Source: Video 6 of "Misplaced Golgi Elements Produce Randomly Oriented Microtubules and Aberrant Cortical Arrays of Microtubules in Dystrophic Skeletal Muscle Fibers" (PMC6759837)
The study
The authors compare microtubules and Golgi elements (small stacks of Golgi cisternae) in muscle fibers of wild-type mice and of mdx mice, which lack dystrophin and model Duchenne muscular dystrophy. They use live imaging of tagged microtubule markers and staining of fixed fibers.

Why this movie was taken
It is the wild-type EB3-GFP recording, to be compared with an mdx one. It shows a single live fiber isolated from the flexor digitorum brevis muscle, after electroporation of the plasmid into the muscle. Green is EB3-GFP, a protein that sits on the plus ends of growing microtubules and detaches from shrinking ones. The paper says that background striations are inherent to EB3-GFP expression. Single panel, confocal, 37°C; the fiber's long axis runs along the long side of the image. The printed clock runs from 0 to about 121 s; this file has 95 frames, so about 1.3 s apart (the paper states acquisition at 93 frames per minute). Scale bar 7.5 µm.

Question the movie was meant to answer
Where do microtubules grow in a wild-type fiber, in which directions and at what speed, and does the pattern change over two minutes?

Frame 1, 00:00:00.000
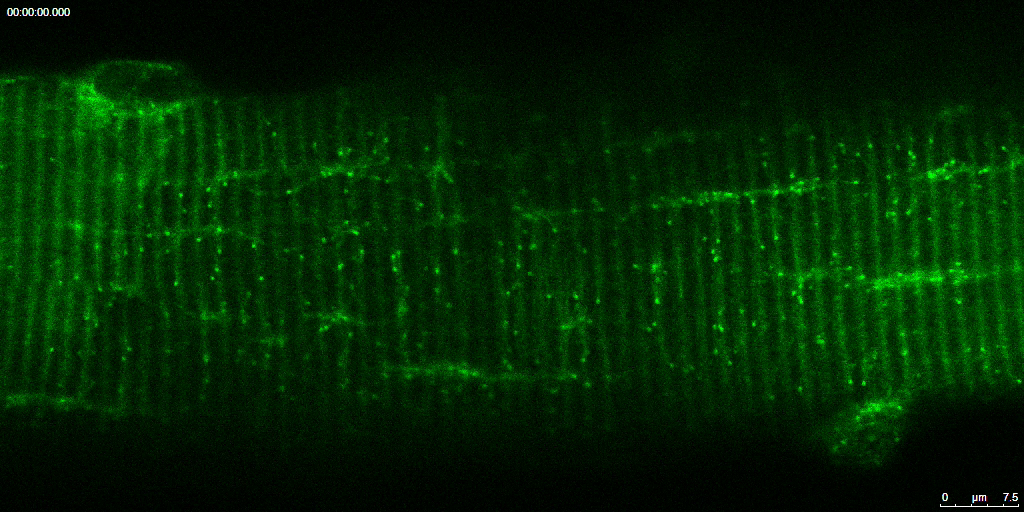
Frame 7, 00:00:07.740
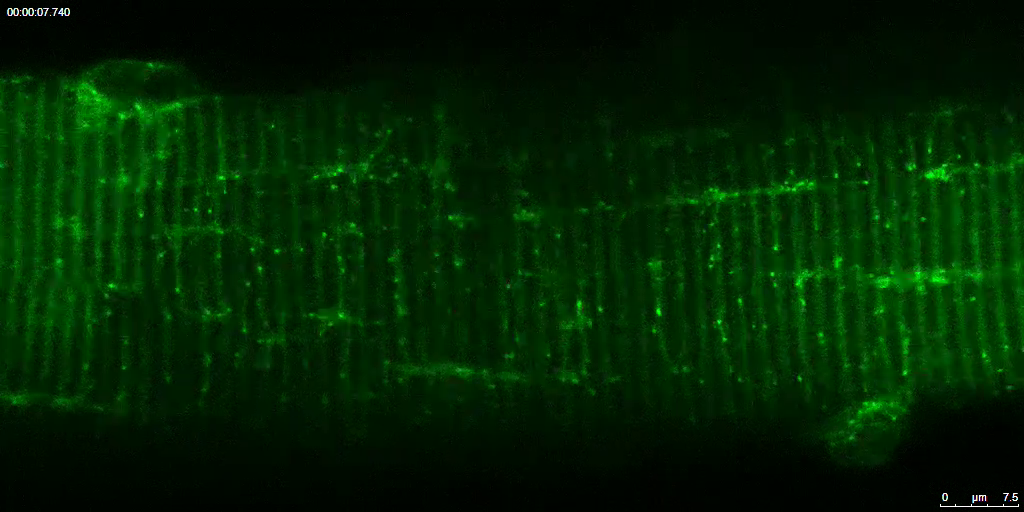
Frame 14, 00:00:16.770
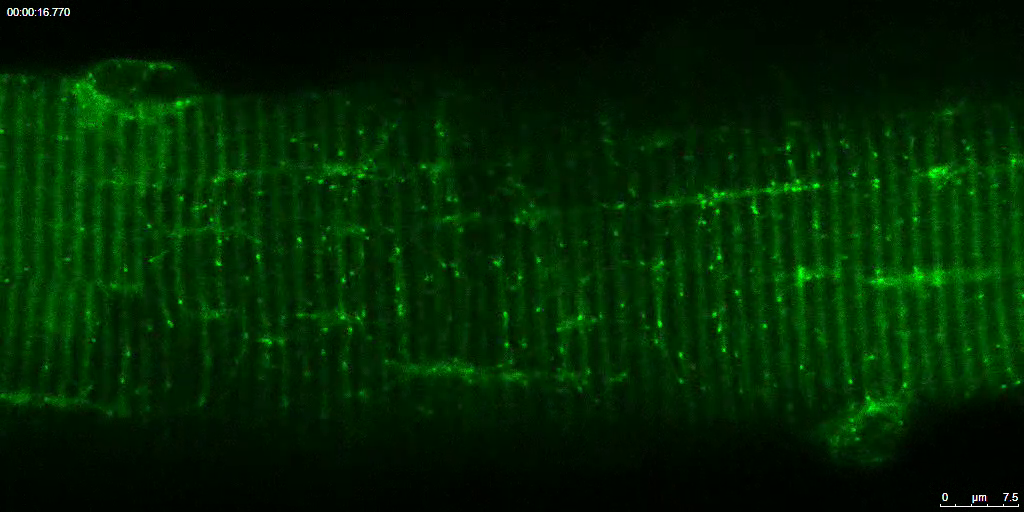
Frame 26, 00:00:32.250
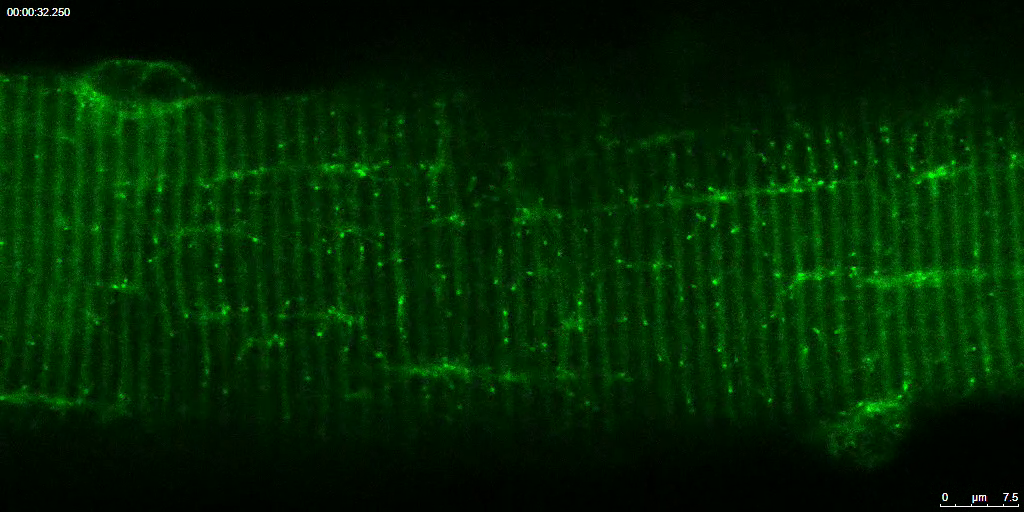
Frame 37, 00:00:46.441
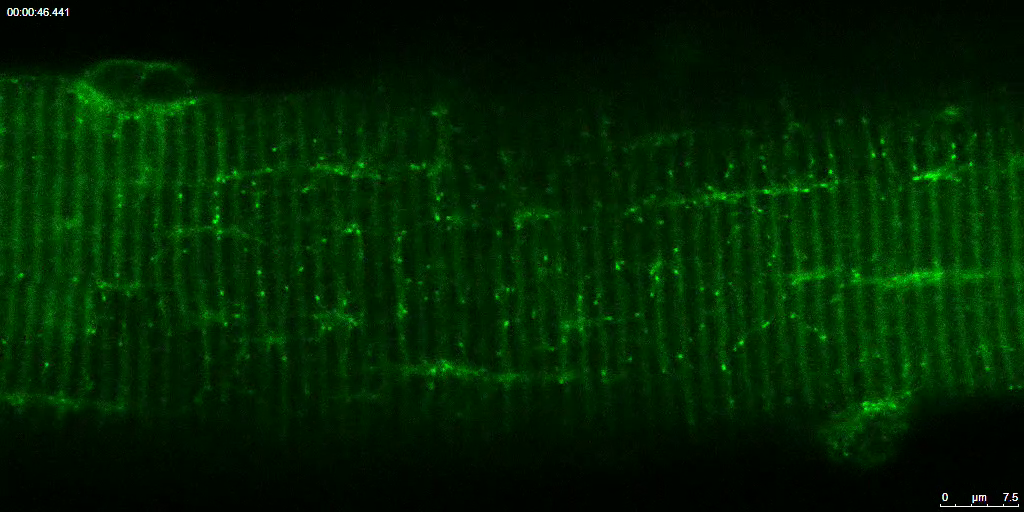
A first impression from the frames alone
Transverse microtubules grow mostly toward one fiber edge, while longitudinal growth is balanced. Earlier tracking in this movie counted 249 transverse runs toward the edge bearing the lower nucleus and 105 the other way; longitudinal runs were 123 and 120. The bias appears in early, middle and late intervals, so it is not one burst. EB3 marks plus ends, so the counts imply an excess of transverse plus ends pointing around the fiber in one sense. A fiber with scattered nucleation sites and no centrosome would be expected to grow equally both ways. Possible causes, all inference: a handed circumferential array, more nucleation on the opposite flank, dystrophin-linked guidance at the membrane, or a tilted optical section that samples one flank. In the mdx recording, tips followed the same way were rarely transverse (48 of 270) and unbiased, but that compares one fiber with one fiber.

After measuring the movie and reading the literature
Crosswise microtubules grow mostly one way in one fiber
In one recorded muscle fiber, 371 of 528 microtubule growth runs across the fiber headed toward the same edge, because most crosswise tracks keep one fixed direction and about 70% of tracks share it, while growth along the fiber was balanced.

Microtubules in a mature muscle fiber are seeded at many scattered Golgi elements, so growth across the fiber might be expected to run equally in both senses. In this one wild-type EB3 recording it does not. The tests that would give the cause (z-stacks, known fiber face and ends, a source marker, more EB3 fibers) cannot be run on these files.

Independent tracking gave 371 of 528 transverse runs toward the edge with the lower nucleus, while longitudinal runs were 195 and 196. The excess holds at four thresholds and in every quarter of the movie; shuffled frames abolish the runs. A correlation method without tracking shows the same dominant lobe. The field barely drifts, and synthetic up and down comets are recovered about equally. The first reader's observation is confirmed.

Its meaning is narrower than 'plus ends pointing around the fiber'. Runs repeat on the same tracks. Pairs in one place agree 87% of the time, and 85% when more than a minute apart, so the unit is a track with lasting polarity. Counted so, 170 of 244 untied track groups point down, and 38 of 49 sarcomere-width bands; broad blocks reduce significance to p=0.03. The bias is patchy: the middle of x 256-512 is 44:50 and the right end 22:28. Starts at visible longitudinal bundles are unequal, 93 down to 30 up. Nuclei contribute near the edges, but beyond about 14 um from both the ratio is 312:127.

Generality is not established. In GFP-tubulin recordings, tip tracking gave 76:34 in Video 1, where shrinking tips did not cleanly reverse as they should, and no firm bias in Video 2 (17:29, but 15:15 at another setting). The mdx EB3 fiber leaned the other way, 50:76, fading to 28:30 at the strictest threshold, so it is neither a repeat nor a clean unbiased control.

The best-supported account is fixed-polarity tracks reseeded from stationary sources, with the net direction set by where those sources lie relative to the section. Lasting polarity is seen; the reseeding and geometry are inferred. A flank-only section remains plausible, since the ratio rises toward the lower edge. A coordinated or handed array is not excluded but is unlikely on this evidence.

The paper shows this movie in Fig. 2F and calls growth bidirectional; its orientation plots merge opposite senses, and it does not count them in what I read. A later FDB study measured EB3 directionality without a transverse imbalance in the passages read. The 2013 founding paper could not be read.

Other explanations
1. Coordinated or handed circumferential array (about 0.12). For: 38 of 49 bands; every fifth of the fiber width is down-biased. Against: neutral or reversed regions; no constant sign across 4 movies. Image up/down cannot be converted to clockwise/counterclockwise here. 
2. One flank sampled, growth radiating from a crown or source row (about 0.25; a form of the best explanation). For: down:up goes from 42:32 in the top fifth to 51:15 in the bottom fifth; in Video 1 the excess is at the top of the field (27:8, 19:3) and gone at the bottom (5:7). Against: all fifths are down-biased and both edges with nuclei are in view. Not testable without z. 
3. Nuclei as main sources (about 0.1). For: 33:9 near the upper nucleus, 26:21 near the lower one. Against: 312:127 beyond 150 px (about 14 um) from both. 
4. Dystrophin sets the sense: untested. The mdx fiber leans up (50:76) and left (173 left, 140 right), so it is not the unbiased contrast the first reader assumed; at strict threshold its transverse bias is gone (28:30). 
5. Artefact of drift, scan, codec or linking (<0.03): drift 0.15 px, longitudinal balance, synthetic recovery, no downward bias in Video 7.

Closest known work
Nearest opened besides the source: PMC10171867 (passages). Same: EB3-GFP in live mouse FDB fibers, tracked, with 'polymerization directionality' quantified. Differs: compares diets (no effect); the passages read do not report an imbalance between the two transverse senses. I did not see its plotted panel, so it may hold relevant data. 
PMC6759837 (source, opened): same movie; reports orientation and bidirectional growth, not the balance. 
Oddoux et al. 2013, J Cell Biol, source of the bidirectional claim: not readable under the ids tried. 
PMC1971230: abstract only; EB3 in myoblast fusion. 
Left as new: the count of opposite transverse senses, and that direction is a lasting property of single tracks, in one fiber.

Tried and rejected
Rejected: drift, threshold choice, detector asymmetry, short-run noise (bias in every length class), one early burst (all quarters), a few prolific tracks (170:74 clusters), nuclei as sole source (312:127). 
Inconclusive or against: correlation of GFP-tubulin difference images was too blurred to decide. Tip tracking gave fewer runs; shrinking runs were faster, as expected, but did not cleanly reverse sign in Video 1 (28:28 at the main setting; 10:24 and 6:3 at others), so Video 1 is weak support. Video 2 shows no firm bias. Video 7 leans the other way but not at strict threshold. Blocks of 128 px weaken significance to p=0.03.

